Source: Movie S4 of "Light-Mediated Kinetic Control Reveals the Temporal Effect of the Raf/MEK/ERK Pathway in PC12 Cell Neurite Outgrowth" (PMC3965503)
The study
The authors build a light-gated protein pair (CRY2PHR and CIBN) that recruits the kinase Raf1 to the plasma membrane, to control the timing of Raf/MEK/ERK signalling. They assay ERK in NIH 3T3 mouse fibroblasts and neurite growth in rat PC12 cells.

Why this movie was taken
It is the growth factor comparison for the light experiments. NIH 3T3 cells were transfected with ERK2-GFP only, without the light-gated proteins, and treated with EGF (label: 50 ng/mL), which stays present. Green shows where ERK2-GFP is; its distribution between cytoplasm and nucleus is the readout. Single panel, live epifluorescence, 100x oil objective, blue light pulses (about 472 nm, 100 ms) every 30 s to image GFP. The printed clock runs from 0.0 to 30.0 min over 61 frames. The EGF label is already on at 0.0 min; the exact moment of addition is not stated. Scale bar 10 µm.

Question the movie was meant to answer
Does the distribution of ERK2-GFP within the cell change over 30 min with EGF, and if so, when and how?

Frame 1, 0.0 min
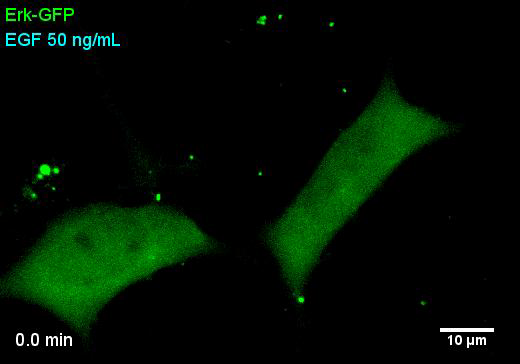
These two NIH 3T3 fibroblasts carry ERK2-GFP, a tagged version of the last kinase in the Raf/MEK/ERK cascade. From other work, EGF makes its receptor dimerise and phosphorylate itself, which loads Ras with GTP; Ras then brings Raf to the plasma membrane, the step the light system imitates. Raf activates MEK, and MEK phosphorylates ERK. In resting cells MEK, which is exported from the nucleus, helps hold ERK in the cytoplasm. Phosphorylated ERK lets go of MEK and passes through nuclear pores to act on transcription factors, until phosphatases and export reverse the shift. The movie asks whether and when sustained EGF moves ERK2 this way. The tag reports location, not phosphorylation.

At 0.0 min neither cell concentrates ERK2 in its nucleus. ERK2-GFP fills both cells almost evenly, and the nuclear borders are hard to make out. In the broader cell, two dark patches are probably nucleoli that exclude the protein, implying that the nucleus around them already holds about as much ERK2-GFP as the cytoplasm. The elongated cell's mid-region is only faintly dimmer. Overexpressed ERK2 may outnumber its MEK anchors, allowing this even spread. Since EGF's addition time is unstated, I take this as the starting distribution, not a proven unstimulated state.

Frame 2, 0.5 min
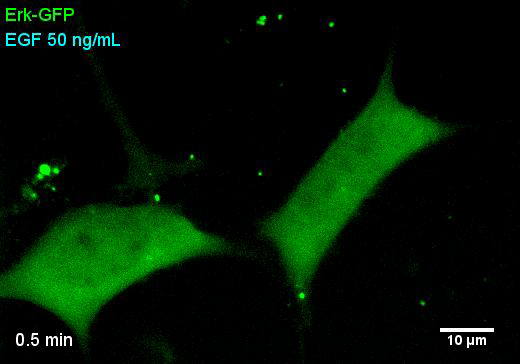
ERK2 has not moved into the nucleus in either fibroblast over these first 30 seconds. The nucleolus-like patches in the broader cell stay dark against surroundings that are no brighter than the cytoplasm, and the elongated cell's middle remains, if anything, slightly dimmer than its ends. This doesn't mean the pathway is silent: receptor, Ras, Raf and MEK activation must come before ERK is phosphorylated, and in other studies of EGF-treated cells nuclear accumulation usually takes a few minutes.

Both cells look brighter throughout, and a faint neighbour and several thin processes have become visible. New ERK2-GFP could not be made and mature this fast, so a focus or illumination change is the likelier cause. The tapered tips were therefore probably already there, and I would not read them as EGF-driven protrusion. From here, the ratio of nuclear to cytoplasmic signal matters more than total brightness.

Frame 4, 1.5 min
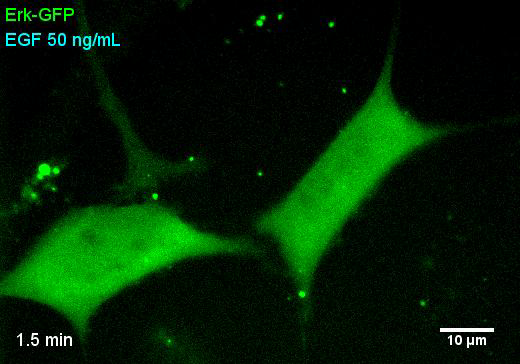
ERK2 is still not accumulating in the nucleus at 1.5 min. In the broader fibroblast, the nucleoplasm around the dark nucleoli is about 10% dimmer than the cytoplasm beside it. The elongated cell's middle stays slightly dimmer than its upper end, with faint dark spots that are probably its own nucleoli. Signalling may already be under way: in other work, receptor and Ras activation take seconds to a minute or so, but enough ERK must then be phosphorylated and retained in the nucleus to outweigh a large unphosphorylated pool. This tag cannot show those earlier steps.

Both cells, the faint neighbour and the background have brightened together, which again argues for an imaging change rather than more ERK2. The elongated cell's edge between its two upper processes has drawn in by nearly 2 µm since the start. Brightening would push an apparent edge outward, not inward, so this is probably real edge retraction between two anchored processes. Adhesion turnover or actomyosin pull could drive it, and without untreated cells I would not credit EGF.

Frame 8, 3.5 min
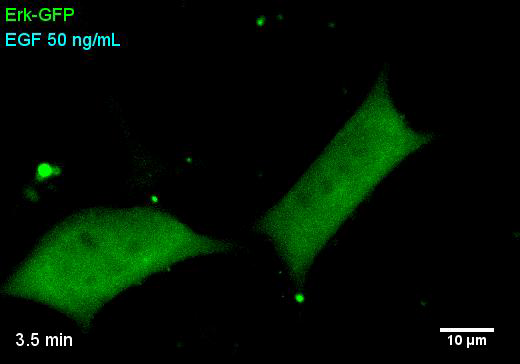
ERK2 still shows no clear nuclear accumulation in either fibroblast by 3.5 min, but the broader cell's nucleus is no longer as dim as it was: its deficit against the cytoplasm has about halved since 1.5 min. Such a small shift would fit the first phosphorylated ERK leaving MEK and entering through the pores, though it is too small to be sure yet. The elongated cell's nuclear level has not moved. Its nucleoli look more distinct at 3.5 min, supporting the earlier guess about what they are, but both cells, the background and the faint neighbour darken abruptly by similar amounts in the same 30 s step. That imaging change alone raises their contrast. Protein loss or bleaching would not be so sudden, and the vanished thin processes need not have retracted.

Tiny bumps appear along the cells' concave edges. These could be early ruffling, which EGF drives through Rac in other cells, but they are too small to be sure.

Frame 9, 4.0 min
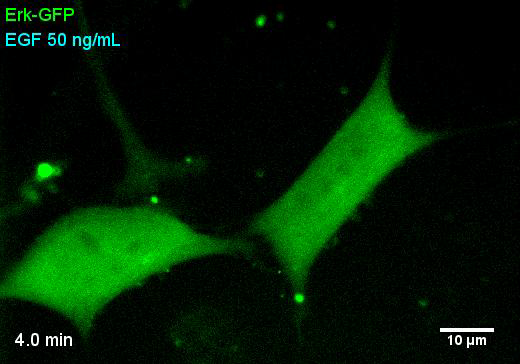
ERK2 has begun to shift toward the nucleus of the broader fibroblast by 4.0 min: its nucleoplasm, about 10% dimmer than the cytoplasm at 1.5 to 2.5 min, now matches it. The rise is smooth through the dark frame at 3.5 min, so it is not part of the flicker. Probably, the first phosphorylated ERK2 is being released from cytoplasmic anchors and entering faster than it is exported, while a small active fraction is still diluted by the large tagged pool. Both cells, the background and the faint neighbour brighten together again, and the elongated cell's nucleoli lose contrast, so their sharpness at 3.5 min was an imaging effect; that cell shows no nuclear rise yet.

The thin processes reappear where they were before, so they had not retracted.

Small bumps persist on the broader cell's concave edge, and faint ones now line the elongated cell's long lower flank. Persistence through the brightness change suggests real membrane structures, perhaps small ruffles from EGF-driven actin assembly, though brighter imaging and the small focus shift at 3.5 min may simply reveal existing ones.

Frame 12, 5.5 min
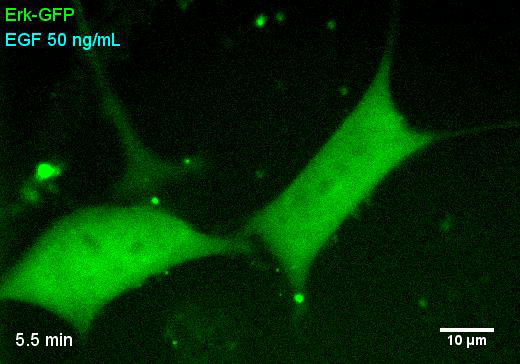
ERK2 is now entering the nucleus of the broader fibroblast. Its nucleoplasm rises from level with the cytoplasm at 4.0 min to about 8% brighter at 5.0 min and 13% brighter at 5.5 min. The bright area surrounds the dark nucleoli, although its border is still soft to the eye. Because the ratio between compartments changes within one cell, the shared brightening at 5.5 min cannot explain it. MEK is probably now phosphorylating ERK2 fast enough that release from cytoplasmic anchors and entry through the pores outpace export. In other EGF-treated cells ERK is often strongly phosphorylated by about 5 min, which fits this timing if EGF was added near the start.

The elongated cell shows no comparable shift: its nucleoli are somewhat easier to see and its middle is no longer clearly dimmer than its ends, but its nuclear level has barely risen.

The broader cell's concave margin smooths slightly, while small projections persist along the elongated cell's lower flank. These could be ruffles, spikes or retraction fibres already there, so they are weak evidence for EGF-driven actin assembly.

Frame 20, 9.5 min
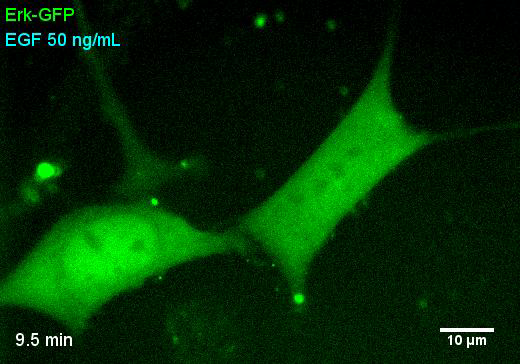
ERK2 becomes strongly concentrated in the nucleus of the broader fibroblast. The entry under way at 5.5 min continues steadily: a nuclear outline is visible by about 6.5 min, when the nucleoplasm is about 26% brighter than the cytoplasm, and the ratio peaks near 1.4 at 8.0 to 9.0 min and largely holds at 9.5 min. The cytoplasm around it dims slightly, so this is redistribution within one cell. The dark patches lie inside the bright oval, which strongly supports their being nucleoli. Probably, active MEK has phosphorylated enough ERK to free it from cytoplasmic anchors, and nuclear partners now retain it faster than it is exported. In EGF-treated PC12 cells, tagged ERK2 also enters the nucleus transiently and was scored at about 8 min (PMC4736105).

The elongated fibroblast responds weakly. No bright nucleus stands out, but a nucleus-sized area around its nucleoli rises by about 8% relative to the cytoplasm at either end between 5.0 and 9.5 min. Differences in receptor number or MEK activity could explain this, and slow thinning of the cell ends could contribute. Its flank projections persist without obvious growth.

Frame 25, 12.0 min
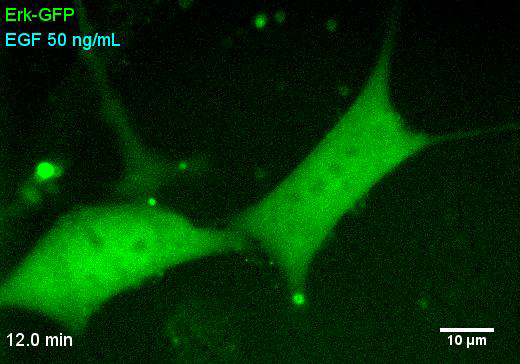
ERK2 is now leaving the nucleus of the broader fibroblast, although EGF is still present. The nuclear-to-cytoplasmic ratio falls from about 1.38 at 10.0 min to 1.30 at 11.0 min and 1.23 at 12.0 min, so the border softens but well over half of the accumulation remains. The cytoplasm regains signal while the nucleus fades, which points to redistribution rather than bleaching. The tip of the elongated cell suggests a small late focus shift, but the fade began earlier.

The accumulation held its maximum for only about 2 min, from 8.0 to 10.0 min, before reversing. Dephosphorylation and export probably now outpace entry: existing phosphatases remove ERK's phosphates, and MEK can rebind it and carry it out. In other cells, ERK feedback on SOS and Raf, plus receptor internalisation, weakens the input despite continued EGF. Newly made phosphatases seem less likely this early.

The elongated fibroblast does not follow this fall. Its small nuclear excess holds or rises slightly through 12.0 min, so its weak response also appears slower, although it still forms no bright nucleus.

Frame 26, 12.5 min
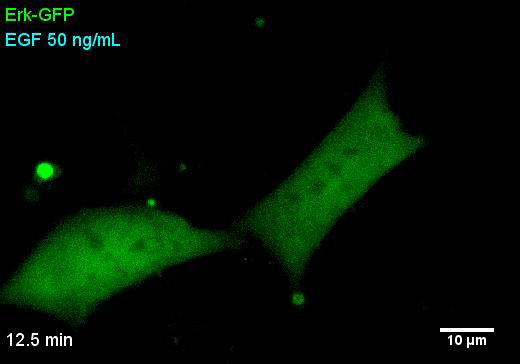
ERK2 is still partly concentrated in the broader fibroblast's nucleus at 12.5 min, even though the cell as a whole looks dark. Both cells, the neighbour and the background darken together in this single 30 s step, so the dimming is an imaging change and not ERK2 loss. The nucleus keeps a lead of roughly 20% over the cytoplasm, on a line between 12.0 and 13.0 min, so export is proceeding gradually: the pulse is in decline but not over. Dephosphorylated ERK2 must cross the pores or be carried out by MEK, which probably spreads its exit over several minutes.

The elongated fibroblast still has no bright nucleus, and its weak nuclear excess is unchanged. Its nucleoli sharpen with the dimming, as at 3.5 min, so nucleolar contrast alone says little about nuclear ERK2. Its thin processes fade below detection, which need not mean they retracted.

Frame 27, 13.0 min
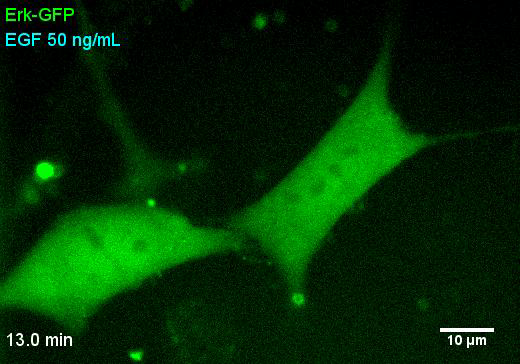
ERK2 continues to drain from the broader fibroblast's nucleus at 13.0 min. The border is now hard to see, but the nucleoplasm around the two nucleoli is still about 16% brighter than the cytoplasm, roughly half of the peak accumulation. The fall is steady from 10.0 min onward, including through the dark frame at 12.5 min, which fits export and dephosphorylation gradually outpacing entry rather than a sudden shut-off. ERK2 is probably still shuttling through the pores, and a fraction of it may remain phosphorylated.

Both cells, the faint neighbour and the background brighten together in this 30 s step, which is imaging recovery rather than new ERK2. The elongated fibroblast's long thin processes reappear in full, too quickly for regrowth, confirming that they had not retracted. Its nucleoli remain visible and no bright nucleus emerges, but its nuclear level still sits about 10% above the cytoplasm at its ends, a small excess that has lasted since about 9.5 min.

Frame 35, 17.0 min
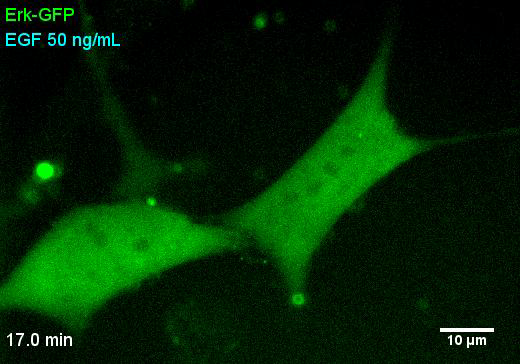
ERK2 finishes leaving the nucleus of the broader fibroblast, even though EGF is still present. The nuclear-to-cytoplasmic ratio falls from about 1.16 at 13.0 min to 1.02 at 15.0 min and just below 1 by 17.0 min, so the nuclear pulse ends at about 15 to 16 min. The pathway has therefore probably adapted: feedback and receptor internalisation would lower the drive from Ras to MEK, while phosphatases and MEK-assisted export return ERK2 to the cytoplasm. Low ERK activity could persist unseen. In some EGF-treated epithelial cells, ERK re-enters the nucleus in regular oscillations, reported as roughly 15 min apart, so it is too early to exclude another pulse here.

The elongated fibroblast's small nuclear excess also declines, from about 10% at 14.0 min to 5% by 17.0 min, later than its neighbour's, as expected for a weak, slow response. A small bright spot near its upper end from about 14.5 to 17.0 min could be a vesicle or debris. The margins of both cells change slowly: the broader cell's end facing its neighbour widens slightly, which need not depend on EGF.

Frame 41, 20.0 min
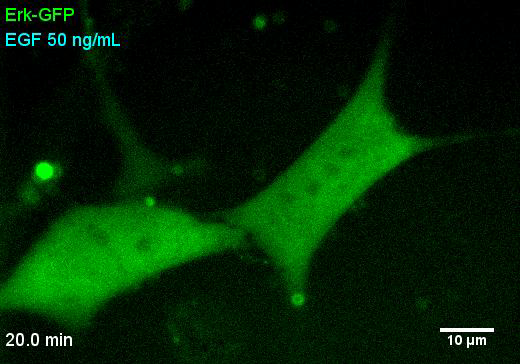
ERK2 shows no second nuclear accumulation through 20.0 min, about 11 min after its peak in the broader fibroblast and with EGF still present. The nucleoplasm around that cell's two nucleoli drifts from level with the cytoplasm to about 6% dimmer, close to where it began. A faint dark line between the nucleoli, easiest to see from 19.0 min, may be a fold or edge of the nucleus, but no bright oval forms like the one at 7.5 min.

This fits an adapted pathway, in which phosphatases and export offset whatever ERK activity sustained EGF still drives. It cannot tell residual signalling from none, and the movie has yet to cover the roughly 15 min interval at which a second pulse could come.

The elongated fibroblast keeps its row of nucleoli, and the last of its weak nuclear excess continues to fade. The small spot near its upper end is gone by about 18.0 min, consistent with a moving vesicle or debris leaving focus. The broader cell slowly widens at the end facing its neighbour, by a little under 1 µm since 17.0 min, probably by local spreading; nothing here shows whether EGF drives it.

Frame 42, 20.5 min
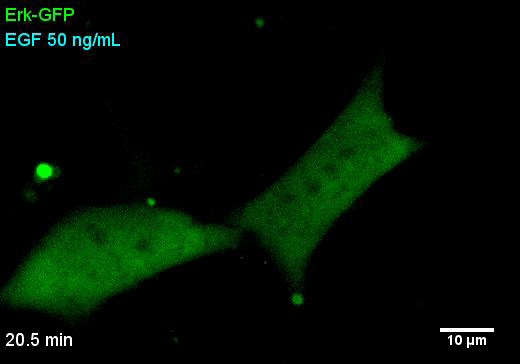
ERK2 does not redistribute in either fibroblast between 20.0 and 20.5 min. Both cells, the faint neighbour and the background darken together in one 30 s step, as at 3.5 and 12.5 min, so this is an imaging change and not ERK2 loss; the thin processes that vanish need not have retracted.

The darker frame serves as a check on the nucleus. In the broader cell, the nucleoplasm around the two nucleoli is level with or slightly dimmer than the cytoplasm, whereas in the comparable dark frame at 12.5 min it was still clearly brighter. The same dimming therefore neither hides nor creates nuclear contrast, and export and MEK binding have probably cleared the excess left from the pulse. Differences in cell thickness could also contribute to the small remaining offset. The elongated cell's nucleoli sharpen with the dimming, but no bright nucleus appears, so neither cell shows a second response to the EGF still present.

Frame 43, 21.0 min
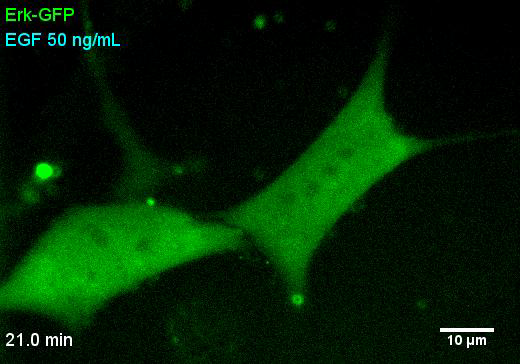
ERK2 does not move between compartments in either fibroblast from 20.5 to 21.0 min. Both cells, the faint neighbour and the background brighten together, so this is recovery from the brief imaging dip rather than new ERK2, and the long thin processes return in place because they had never retracted.

In the broader cell, the nucleoplasm around the two nucleoli remains level with, or slightly dimmer than, the cytoplasm toward the cell's ends. Because that small offset appears in both the dark and the bright frame, it is not caused by the flicker, though the thinner or thicker parts of the cell could still produce it. ERK2 probably keeps shuttling through the pores, with export and MEK binding matching entry while EGF remains.

The elongated cell's nucleoli stay visible without a bright nucleus. At about 12 min past the broader cell's peak, neither cell shows a second pulse, although one could still come.

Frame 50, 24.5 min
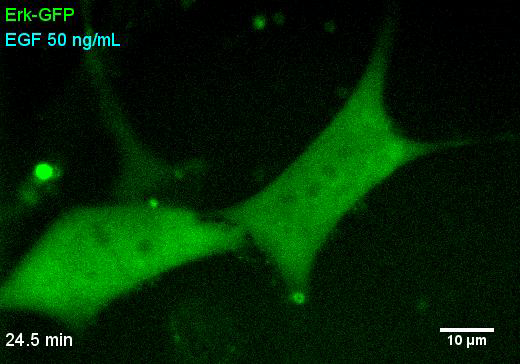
ERK2 makes no second entry into the nucleus through 24.5 min, about 15 min after the broader fibroblast's peak and with EGF still present. The nucleoplasm around that cell's nucleoli stays 7 to 9% dimmer than the cytoplasm toward both ends. The interval at which some epithelial cells pulse again has now been reached, so a single pulse followed by adaptation looks more likely here, although a later or weaker pulse is not excluded. Phosphatases, export and MEK binding probably still offset whatever active ERK remains.

The elongated fibroblast's weak nuclear excess has also gone, leaving its nucleoli in an even field. Cytoplasm looks brighter at the base of its side process by 24.5 min, with ERK2-GFP acting as a cytoplasmic filler that shows local volume. Cytoplasm may be gathering there as the cell reshapes: the edge between its upper processes has drawn in a little further since 21.0 min. The broader cell's facing end has meanwhile filled out toward this neighbour. Without untreated cells I cannot attribute this slow reshaping to EGF.

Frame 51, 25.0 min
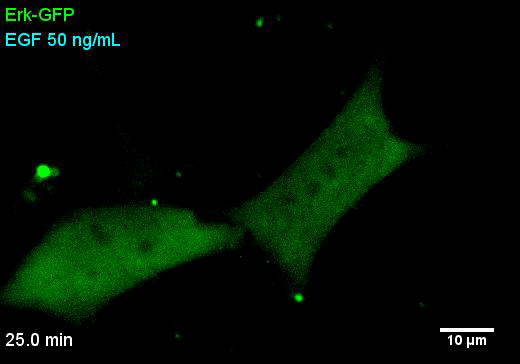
ERK2 does not change compartments in either fibroblast between 24.5 and 25.0 min. Both cells, the faint neighbour and the background dim together in one 30 s step, as in the earlier dips, so neither ERK2 loss nor export is needed to explain it. The small ring beside the elongated cell's lower tip tightens to a compact spot, so focus shifts in the same step; whether that contributes to the dimming is unclear. The thin processes fade, which need not mean retraction, while the bright base of the side process remains just visible.

In the broader cell, the nucleoplasm around the nucleoli remains level with, or slightly dimmer than, the cytoplasm toward the cell's ends, much as in the dark frame at 20.5 min. The elongated cell's nucleoli sit in an equally even field. With EGF still present, phosphatases, export and MEK binding are probably still balancing nuclear entry, so neither cell shows a second pulse, though weak ERK activity could persist unseen.

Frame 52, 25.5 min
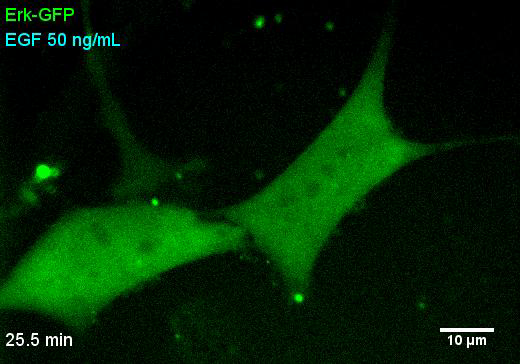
ERK2 stays evenly shared between nucleus and cytoplasm in both fibroblasts from 25.0 to 25.5 min. Both cells, the faint neighbour and the background brighten together, so this is recovery from the imaging dip and not new ERK2. In the broader cell, the nucleoplasm around the nucleoli is still no brighter than the cytoplasm toward its ends, and the elongated cell's nucleoli lie in an even field with no nuclear border. With EGF still present, entry and export probably remain balanced, and neither cell shows a second pulse about 16 min after the broader cell's peak.

The elongated cell's long upper and side processes return in place, so they had not retracted. The spot at its lower tip stays compact although brightness has recovered, so the focus shift probably did not cause the dimming. The cytoplasm at the base of the side process is still bright in this new focus, which supports a real local thickening there.

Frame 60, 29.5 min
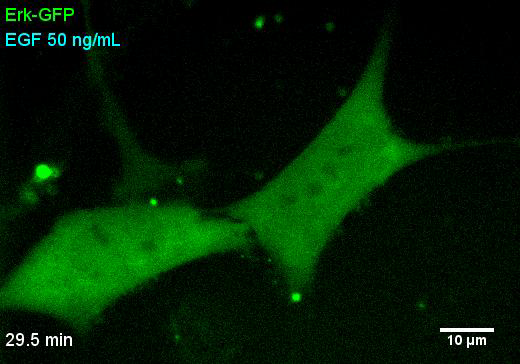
ERK2 makes no second entry into the nucleus in either fibroblast through 29.5 min, about 20 min after the broader cell's peak and with EGF still present. That cell's nucleoplasm remains about 8% dimmer than the cytoplasm toward its ends, and the elongated cell's nucleoli still lie in a field with no bright nucleus. The broader cell's response is therefore one pulse, beginning at about 3 to 4 min, peaking near 9 min and over by about 15 to 16 min. Its ERK2 pool probably keeps shuttling, with dephosphorylation and export preventing build-up. Sustained EGF does not sustain nuclear ERK2 here, although low ERK activity could persist unseen.

The cytoplasm at the base of the elongated cell's side process stays bright, as it has since before the focus shift at 25.0 min, so local thickening as the cell remodels is likely. The broader cell's end facing this neighbour widens by a further micrometre or so. Such slow reshaping need not depend on EGF.

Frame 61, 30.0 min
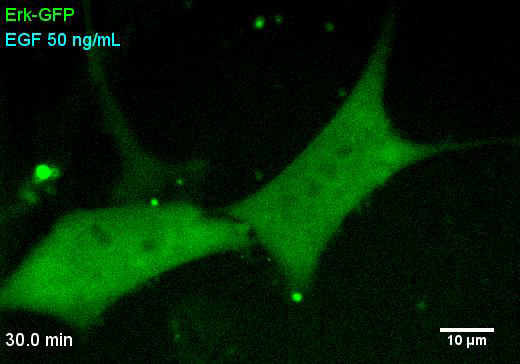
ERK2 does not redistribute in either fibroblast over the last 30 s, so the movie ends with the protein almost evenly spread although EGF is still present. The broader cell's nucleoplasm remains slightly dimmer than the cytoplasm toward its ends, and the elongated cell's nucleoli still lie in a field with no nuclear border. Nuclear entry is probably balanced by export and MEK binding, with phosphatases keeping active ERK too low to build up in the nucleus.

Over 30 min, then, one cell showed a single strong, transient nuclear pulse, and the other only a weak, slower rise and fall of about 10%. Adaptation upstream of ERK is a likely cause of the return, but the tag cannot separate weaker Ras-to-MEK input from faster dephosphorylation, and two cells cannot show how typical this is.

The bright cytoplasm at the base of the elongated cell's side process persists to the end, consistent with lasting local thickening rather than a brief fluctuation.

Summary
EGF activates its receptor, which signals through Ras, Raf and MEK to ERK. In other work, phosphorylated ERK releases MEK and builds up in the nucleus until phosphatases and export reverse this. ERK2-GFP reports location, not phosphorylation.

Both fibroblasts began with ERK2 almost evenly spread; in the broader cell the nucleus was about 10% dimmer than the cytoplasm. In that cell ERK2 began to enter the nucleus at about 3 to 4 min, was about 13% higher there than in the cytoplasm by 5.5 min, and peaked near 1.4 times the cytoplasm at 8 to 9 min while the cytoplasm dimmed. It then drained steadily: 1.23 at 12 min, 1.16 at 13 min, level by 15 to 16 min and back near the starting value by about 20 min. No second pulse followed through 30.0 min, although EGF stayed present. The elongated cell never formed a bright nucleus, but its nuclear level rose by about 10%, from about 6 min to a broad maximum at 11 to 14 min, and had faded by about 23 min.

The pathway probably adapted through feedback, receptor internalisation and phosphatases, but the movie cannot separate these. Abrupt whole-field brightness changes were imaging effects.

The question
Yes, strongly in one of two cells and weakly in the other. In the broader cell ERK2-GFP moved into the nucleus transiently, starting at about 3 to 4 min, half-risen by about 6 min, peaking near 9 min, half-fallen by 13 min and over by 15 to 16 min despite sustained EGF. The strongest evidence is the bright nuclear oval from about 6.5 to 11 min and the opposite change in the cytoplasm. The even or slightly cytoplasmic spread at 1.5, 17, 24.5 and 30.0 min brackets the pulse. The answer is partial. The elongated cell's change is small enough that slow changes in cell thickness could contribute. EGF's addition time is unstated, no untreated cell is shown, and location does not prove ERK activity. Delays after EGF addition therefore remain uncertain.

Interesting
The two neighbours responded very differently in strength and speed. I am sure of the difference and fairly sure that the elongated cell's weak rise is nuclear, because it fills a nucleus-sized area around its nucleoli, but not of the cause. Other single-cell work also finds varied ERK responses to sustained EGF (PMC4670727). Receptor number or MEK activity might differ. An ERK activity reporter, with receptor, MEK and ERK2 measured in each cell, would test this.

ERK2 started almost evenly spread rather than held in the cytoplasm. Excess tag may saturate MEK anchors and mask weak responses; in other work, very bright cells carry ERK-GFP in the nucleus without stimulation (PMC2585810). In the study's light-driven Movie S3, the fainter cell also begins with a dimmer nucleus while its brighter neighbour begins even. Prior stimulation could contribute. The even start is clear; the explanation is a guess. Imaging before EGF, co-expressing MEK, or tagging endogenous ERK2 would separate these.

The two cells drew closer. The broader cell's end facing its neighbour filled out from a narrow taper, about 2.5 µm across at 5.5 min, to about 6 µm by 30.0 min, and the elongated cell's edge between its upper processes drew in by several micrometres as its body shifted toward the broader cell. It may be spreading and adhesion at a contact. I am confident of the shape change, since debris on the dish barely moved, but overlap without contact is possible and EGF need not be the cause. Membrane and cadherin markers, with and without EGF, would test it.

